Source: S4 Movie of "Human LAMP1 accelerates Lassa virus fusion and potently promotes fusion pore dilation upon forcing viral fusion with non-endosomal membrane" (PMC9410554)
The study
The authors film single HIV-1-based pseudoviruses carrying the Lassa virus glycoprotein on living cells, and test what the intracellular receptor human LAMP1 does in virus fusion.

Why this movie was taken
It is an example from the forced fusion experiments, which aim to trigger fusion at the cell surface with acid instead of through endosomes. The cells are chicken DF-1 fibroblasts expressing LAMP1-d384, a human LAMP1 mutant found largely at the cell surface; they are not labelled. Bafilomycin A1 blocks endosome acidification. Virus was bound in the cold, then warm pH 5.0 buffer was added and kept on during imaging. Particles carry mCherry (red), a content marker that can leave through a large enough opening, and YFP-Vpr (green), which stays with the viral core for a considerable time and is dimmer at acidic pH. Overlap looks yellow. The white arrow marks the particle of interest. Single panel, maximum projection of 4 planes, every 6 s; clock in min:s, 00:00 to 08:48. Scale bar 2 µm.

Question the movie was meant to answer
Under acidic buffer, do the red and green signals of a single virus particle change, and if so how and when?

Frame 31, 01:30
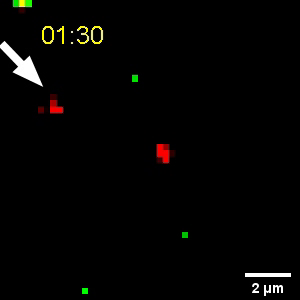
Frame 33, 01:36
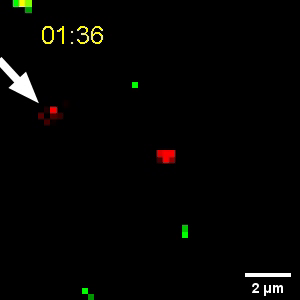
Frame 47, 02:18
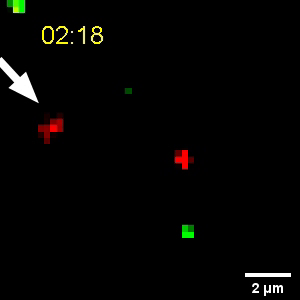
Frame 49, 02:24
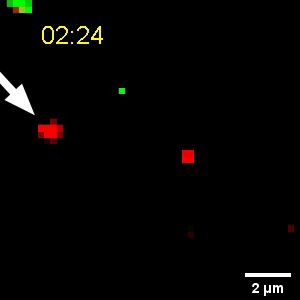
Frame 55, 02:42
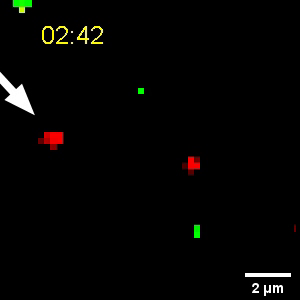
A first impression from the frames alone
Five-minute wait between acidification of the core and abrupt full content release. Seen: YFP-Vpr is gone from the marked virus by 01:18 while mCherry stays. Between 06:12 and 06:18 mCherry vanishes for good and strong YFP-Vpr returns in a single 6 s step. The neighbour loses YFP-Vpr at about the same time but keeps mCherry until it leaves view after about 04:42. Known: Lassa GP needs low pH and is helped by LAMP1, and YFP is quenched by acid. Inference: acid inside the virus is not the rate-limiting step. A slower step may set the time, such as GP-LAMP1 engagement, recruitment of enough GP trimers, a hemifusion stall, or arrival in a more permissive membrane. Once a lasting pore opens, it dilates within 6 s.

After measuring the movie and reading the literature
Known five-minute lag; particle jumps before release
One Lassa-coated particle turns acidic inside and about five minutes later loses its red contents within one six-second frame, as the authors report, but it is linked to its earlier self only across a 4.9 micrometre jump in the frame before release.

What cannot be tested here comes first. One particle releases in this movie, and there is no lipid dye, endosome marker or faster imaging. The cause of the wait is therefore untested.

What is seen: virus particles carry a red content marker that can leave and a green core marker dimmed by acid. In pH 5 buffer the marked particle's green falls to the display floor by 01:18 while red persists. Between 06:12 and 06:18 red falls from 88 to 6 units and green rises from 2 to 148. The clipped display sharpens the first step: in Fig 6B green declines over about 1.5-2 min. The neighbour is a poor comparison. Its green was faint throughout, and it reaches the edge at 04:54.

The first reader missed that, one frame before release, the labelled particle moves 4.87 um in 6 s, against a median step of 0.22 um, while a nearby spot stays still. The five-minute interval rests on linking two red spots across that gap. Matching brightness and an empty old position make the link about 85% likely, not proven. The authors plot this segment as a 0.8 um/s spike and say such tracks fit endosomal transport; uptake was not measured. A multi-micron step before green recovery appears in 0 of 5 other movies, so the jump is not a general feature.

The pattern repeats in part. Green returns abruptly after a quenched period in 5 of 5 other movies, but red leaves in the same step in only 1 of 5 (S1), and in none of the four forced examples of Fig 8. In LAMP1-d384 cells instant release is a minority of forced fusion events. So 'a lasting pore dilates within 6 s' describes one class, and reports passage of mCherry (about 4 nm), not full dilation.

That acidification is not the slow step fits the paper's populations: the endosomal lag is about 18 min without and 8 min with human LAMP1, and forced pores open about five-fold faster with it. One event can neither show this nor choose between receptor contact, trimer recruitment, hemifusion and transport.

All of it is in the source: the S4 caption gives 1.3 and 6.3 min, Fig 6B plots the event, Figs 5 and 7-9 give lags and kinetics. The nearest other paper opened, PMC10406333, studies the acid-induced leakiness and cites the 8 min lag. What remains is an unplotted forced-fusion lag distribution and the identity caveat. Interest is low.

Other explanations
1. Different particle released (another arriving, or the neighbour returning): about 15%. For: the 4.87 um jump. Against: matching mCherry, no leftover red particle. The neighbour (R about 38) was last tracked at the right edge at 04:54, with weak edge red near (294,175) at 05:18-05:24, and would have to return unseen.
2. Part of the wait is transport: the acidified virus is taken up in an endosome equilibrated with pH 5 buffer and fuses after a fast run. About 40%; compatible with the best explanation. For: long straight segment just before release; authors say such tracks fit endosomal transport. Against: no endosome marker, uptake not measured, 0 of 5 other movies with a multi-micron step just before YFP return.
3. Lysis or bleaching: under 3%. YFP recovers in acid and mCherry goes in one step.
4. Focus loss: under 3%. Bright green sits close to where red vanished.
5. Delay tracks buffer exchange: about 5%. YFP was already quenched within about 2 min; the pQCXIP examples quenched at 9.5 and 1.4 min but dequenched at 34 and 42.9 min (S5, S6 captions).

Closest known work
PMC9410554 (source, opened): same event, numbers and reading; nothing is left as new except stating the identity caveat explicitly.
PMC10406333 (opened at passages): nearest other paper, same lab; low pH permeabilises Lassa pseudovirus membranes before fusion, cell contact promotes it, single-virus quenching is fast or slow, and the about 8 min lag in hLAMP1 DF-1 cells is cited. Differs: about permeabilisation, not forced pore dilation.
PMC8448326 (opened at passages): LASV GPC cell-cell fusion at the plasma membrane stalls at hemifusion and BMP promotes pores; supports a barrier after acid, different assay.
PMC5750398 (abstract opening only): Lamp1 promotes fusion in less acidic compartments.
PMC3295812 (abstract opening only): in influenza virions pore formation usually follows internal acidification but does not require it.

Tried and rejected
Frame duplication checked. Field shift at the jump rejected by a static green spot. First step test in other movies misread the scale bar (10 px), so its micron values are wrong; repeated in a check. Corrected steps entering the first YFP-positive frame: S1 0.29, S5 0.40, S6 0.06 um, against medians 0.14, 0.18, 0.19; the step before that: 0.22, 0.04, 0.23 um. The S2 and S3 bars were not read, so micron steps are unavailable there; pixel steps near YFP return were up to about 14 px in S2 and about 3 px in S3, and Fig 4 velocity stays low at those times. Against a unique jump: S3 and the A549 example S7A reach about 0.5 um/s, but minutes from YFP return. The same measure does detect the S4 jump. Neighbour as control rejected: weak YFP, gone before 6.3 min.

